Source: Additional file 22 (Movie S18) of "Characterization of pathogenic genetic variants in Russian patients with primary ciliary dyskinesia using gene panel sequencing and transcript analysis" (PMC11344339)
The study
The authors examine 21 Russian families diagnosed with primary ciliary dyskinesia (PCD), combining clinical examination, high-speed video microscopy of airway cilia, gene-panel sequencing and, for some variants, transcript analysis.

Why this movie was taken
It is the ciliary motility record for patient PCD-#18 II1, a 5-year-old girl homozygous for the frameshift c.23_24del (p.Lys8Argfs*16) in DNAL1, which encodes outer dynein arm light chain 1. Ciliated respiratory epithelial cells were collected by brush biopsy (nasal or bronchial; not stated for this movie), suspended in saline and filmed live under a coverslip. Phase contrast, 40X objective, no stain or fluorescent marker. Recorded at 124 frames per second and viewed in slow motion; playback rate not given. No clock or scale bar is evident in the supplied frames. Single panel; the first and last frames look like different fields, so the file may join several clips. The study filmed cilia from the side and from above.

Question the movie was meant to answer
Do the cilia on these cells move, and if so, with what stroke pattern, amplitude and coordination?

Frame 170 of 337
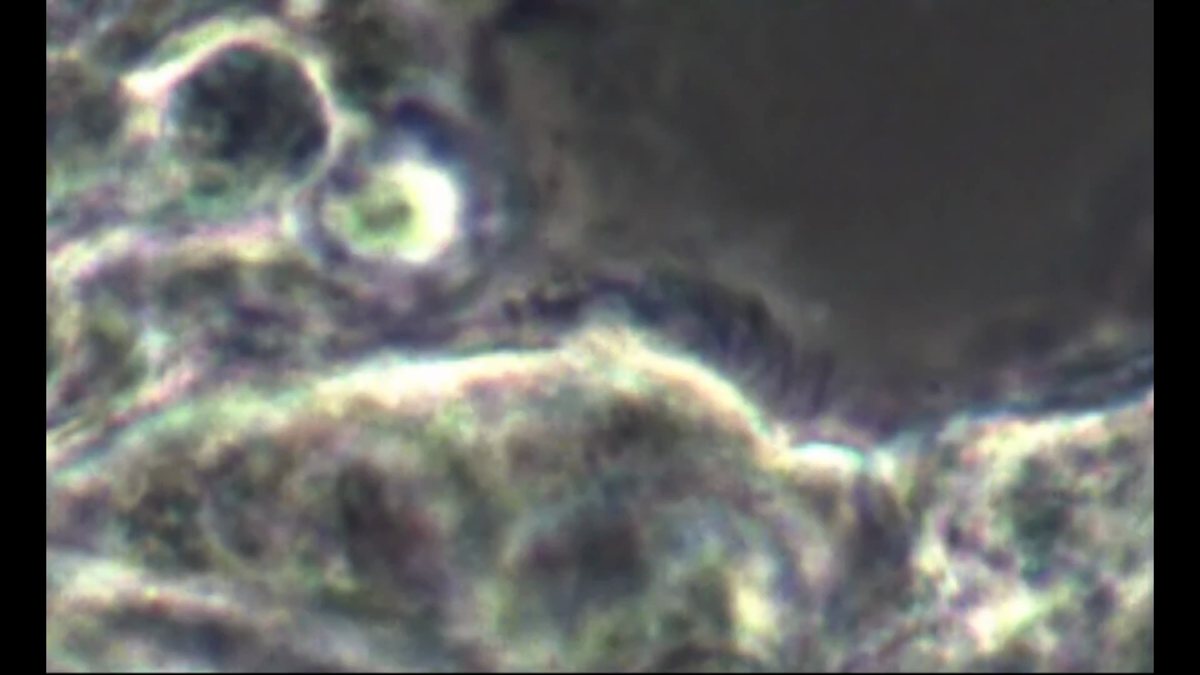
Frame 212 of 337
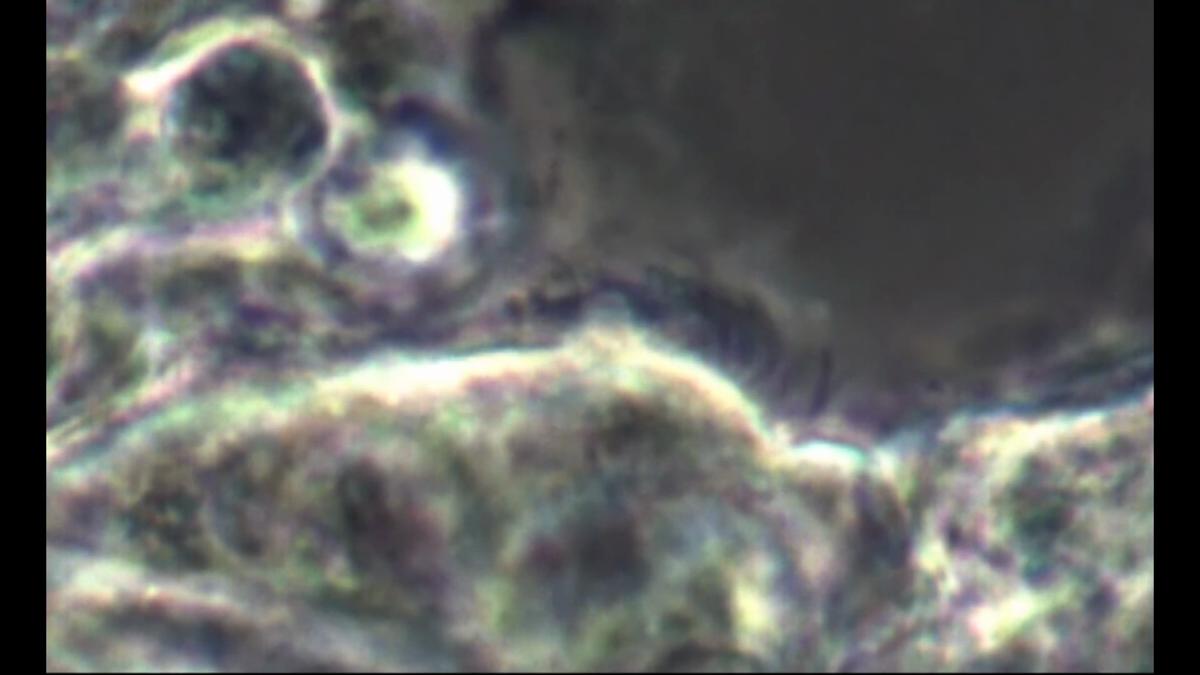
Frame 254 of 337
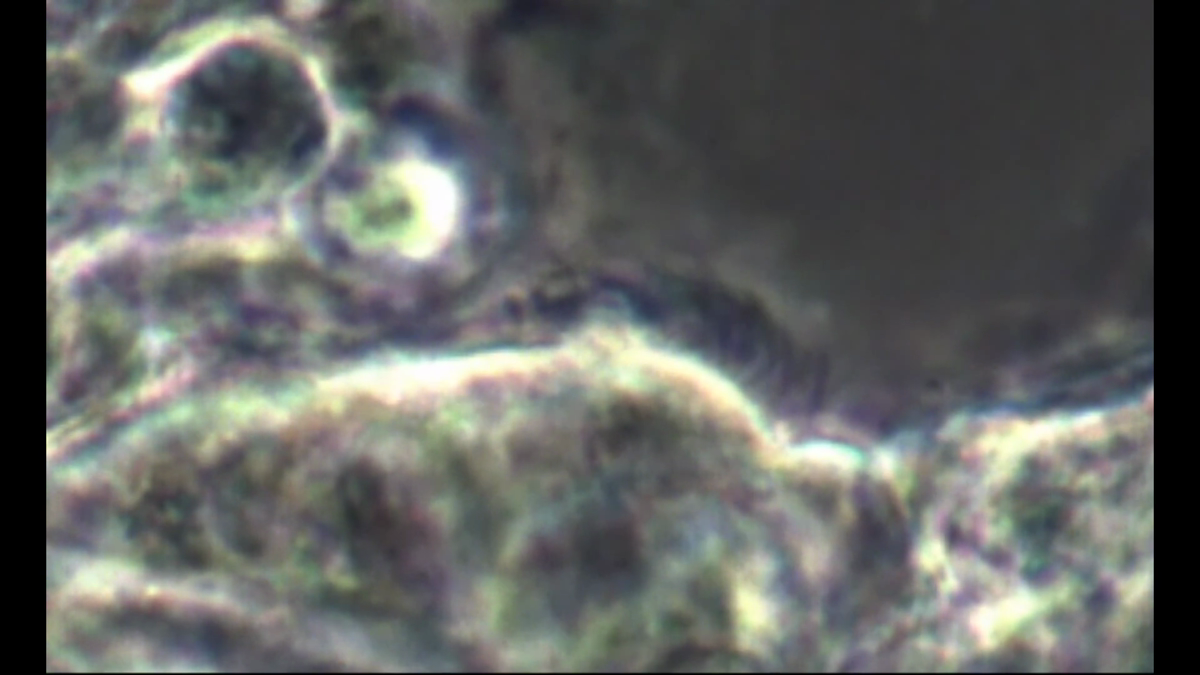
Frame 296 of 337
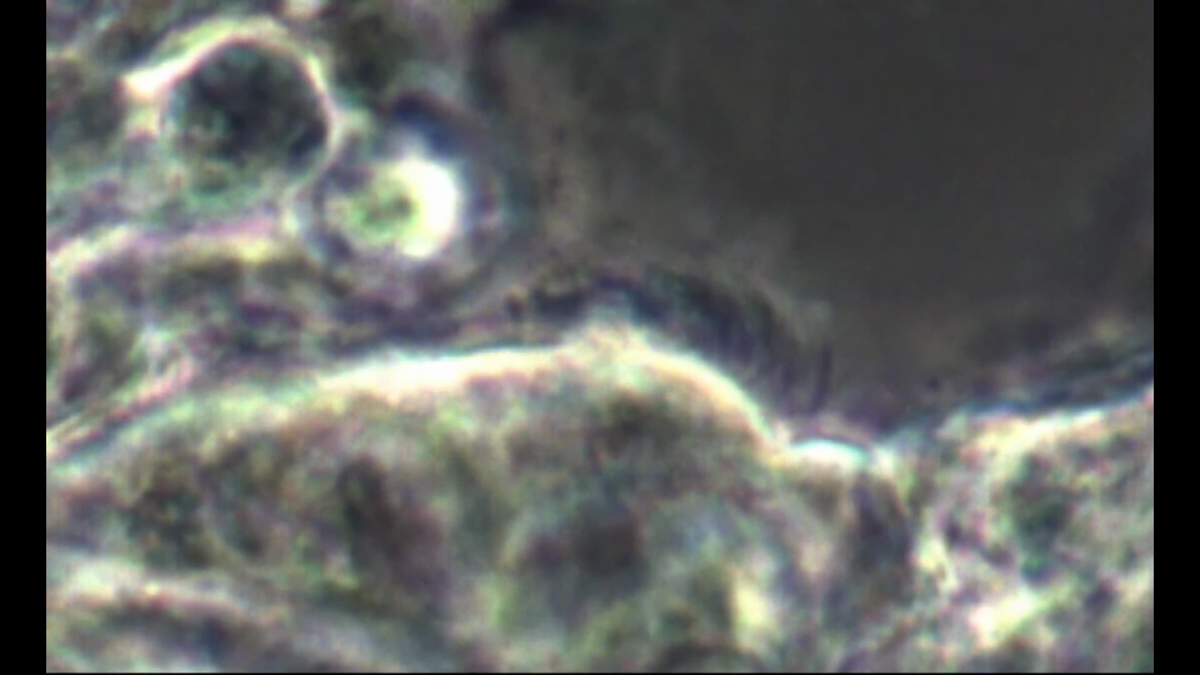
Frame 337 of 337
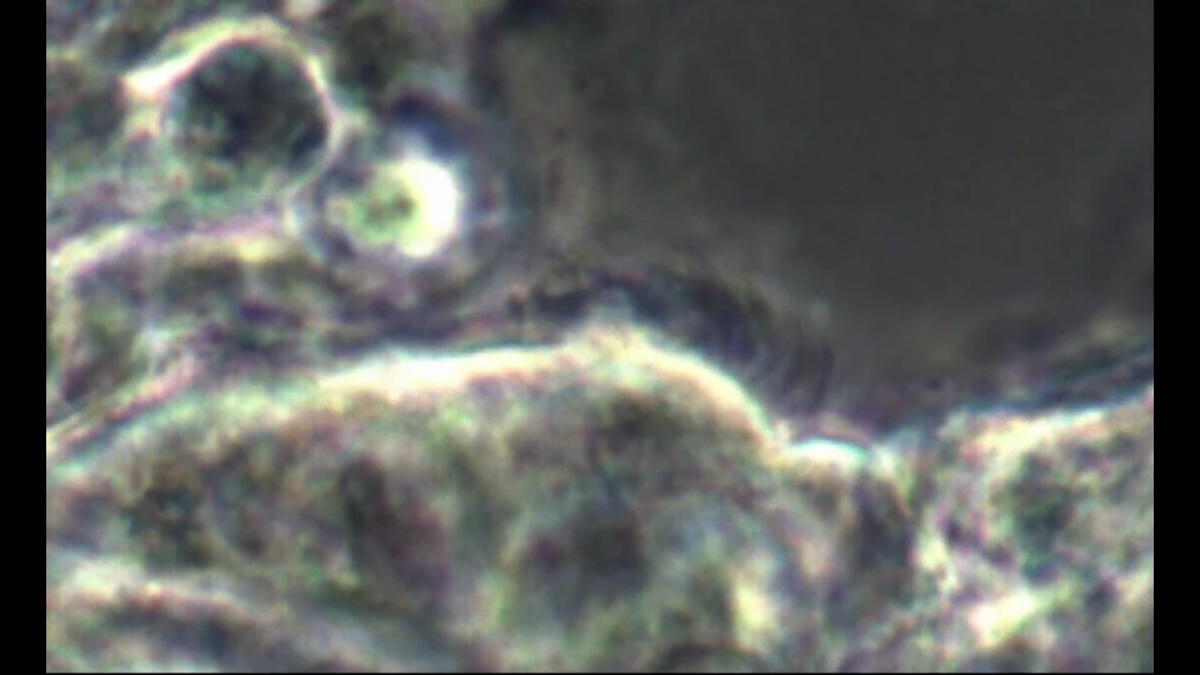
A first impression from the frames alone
One cilium switches quickly between two positions with long pauses, so starting the stroke may be limiting more than its speed. Seen: the cilium swings in near frames 176, 264 and 334 and out near 213 and 296. Each clear swing takes only about 50 ms if file frames are recorded frames, but it holds each position for roughly 0.2 s or more. Established: a healthy airway beat takes about 0.1 s, and outer dynein arms mainly set power and frequency. Inference: the swing itself is not grossly slow, and the low rate comes mostly from the pauses. This looks like a rarely triggered, two-state axoneme more than a uniformly slowed oscillator. If it holds up, loss of LC1 would mainly impair initiation or switching of bends. Swing amplitude also looks reduced, and only one cilium was followed clearly.

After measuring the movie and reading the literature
A weak airway cilium snaps, creeps and pauses
In airway cells from one girl with a DNAL1 mutation, a single followed cilium snapped inward three times and twice held still for about a fifth of a second, but three neighbours moved differently, so the movie does not show that starting the stroke is the specific defect.

The deciding tests could not be run: there is no healthy control, no second DNAL1 movie, no sample pH or ATP value, and no way to tell effective from recovery stroke. The report therefore supports a motion description, not a cause.

The patient is homozygous for a frameshift in DNAL1, which encodes LC1 of the outer dynein arm, and the paper calls most cilia immotile. The first reader noticed a cilium that seemed to jump between two positions and proposed that LC1 loss spares the swing but impairs its start.

The jumps are real. In this one cilium, 3 of 3 inward passes and 2 of 2 outward passes appear in the kymographs. Inward swings take roughly 40-70 ms, and 2 of 2 complete inner holds last about 0.19 s. Drift is below half a pixel and no repeated frames were found.

The two-position picture is only half right. A separate, almost still cilium stands where the 'out' position was read. The moving one passes it, reaches about 47 degrees, creeps further in 2 of 2 passes, and fades. The outer pause was not measured.

Three other moving cilia change the reading. A second tip on the same cell moves out slowly in 2 of 2 passes, about 0.3 s, and returns in about 0.1 s in the one return seen. A first-clip cilium resets twice within two or three frames; one outward drift is slow and another takes about 12 frames. A fourth sways smoothly with no snap. Slow-out, fast-in motion is thus clear in 2 of 4, partial in 1, absent in 1. Swings are not generally spared.

Nor is the behaviour tied to LC1. Holds appear in a DNAH5 patient and a sawtooth in one ZMYND10 clip, so 2 of 5 other movies, judged by eye. Three of 5 do not show it, and a second ZMYND10 clip beats regularly at about 9 Hz. PCD-#21 beats at 5-9 Hz, which makes the time scale plausible.

The nearest result is PMC11312401: isolated mouse tracheal cilia at pH 7.0 pause for 234 ms on average, with a 136 ms effective and a 37-40 ms recovery stroke. The inferred account is weak drive, whether from outer-arm loss or sample condition. LC1 is needed for outer-arm preassembly, so its own role cannot be isolated here.

The paper describes chaotic beating with paralysed lower and middle thirds, without timing in the passages read; Fig. 7 shows no cilia. The tracked cilium moves in its lower part. Additional file 3 was not supplied. What is left as new is timing of a few cilia in one patient.

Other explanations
1. LC1-specific failure to start or switch bends (first reader): ~5%. For: 1 of 4 cilia with fast inward swings and holds. Against: slow strokes in other cilia, holds or sawtooth in DNAH5 and ZMYND10 patients, pauses in isolated cilia with no such mutation. LC1 is needed for outer-arm preassembly and this patient's arms are not described in the passages read, so LC1 cannot be separated from outer-arm loss.
2. Sample condition (pH, ATP, temperature): ~20%. For: pH alone lengthens pauses; clip temperature and age not given. Against, weakly: PCD-#21 under the same general protocol beats at 5-9 Hz, but from another person.
3. Mechanical catching on or pushing by neighbours: ~10%. For: the cilium crosses a still neighbour in a crowded fringe. Against: 3 similar inward snaps. Not tested.
4. Focus loss or mixing of cilia: explains the outer 'hold' (cilium lost, static neighbour at x826); not the inner hold, which stays visible.
5. File-timing artefact: ~5%. No repeated frames, plausible rates in another file; dropped frames not excluded.

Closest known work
Nearest: PMC11312401 (opened), isolated mouse tracheal cilia. Same: beats split into strokes and variable pauses, pauses longer at low pH (234 ms at 7.0, 31 ms at 8.0), recovery stroke ~37-40 ms throughout. Differs: mouse, demembranated, ATP/cAMP-driven, no PCD mutation. Left as new: only the timing of a few residual cilia in one DNAL1-frameshift patient.
- PMC11344339 (opened): the source; same cells, qualitative.
- PMC10651219 (opened): ODAD1 outer-arm PCD, reduced beat frequency; passages read do not separate pauses from strokes.
- PMC10886578 (opened): review; LC1 on the motor's microtubule-binding domain, needed for outer-arm preassembly and ciliary stability.
- PMC2650261 (opened): DNAI1-deficient airway cilia, immotile.
- PMC3555703 (opened): normal rat ependymal stroke geometry.
The searches gave no paper timing strokes and pauses in DNAL1 patients; they cover titles and abstracts of open papers only.

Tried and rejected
- Viterbi angle trace of the flank cilium jumps to static neighbours when the moving cilium fades; used only where the ridge is clear. The second-tip trace fails after ~frame 298; kymograph and a check used there.
- Corridor tracking: outward passes at y360 lock onto the x826 neighbour; second-tip outward trace stalls at frames 284-292 and has low contrast.
- Median-subtracted polar kymograph: background contains the parked cilium, so blank frames 246-260 do not prove a hold.
- Fringe power spectrum: broad low-frequency slope, no clear beat peak.
- CFAP300 variance: clip 2 variance is higher (99.9th percentile 9.3 versus 3.7 in clip 1), cause not separated from drift; not used as proof of immotility.
- One script stopped on memory after the PCD-#21 spectra; the remaining CFAP300 part was rerun in a check.

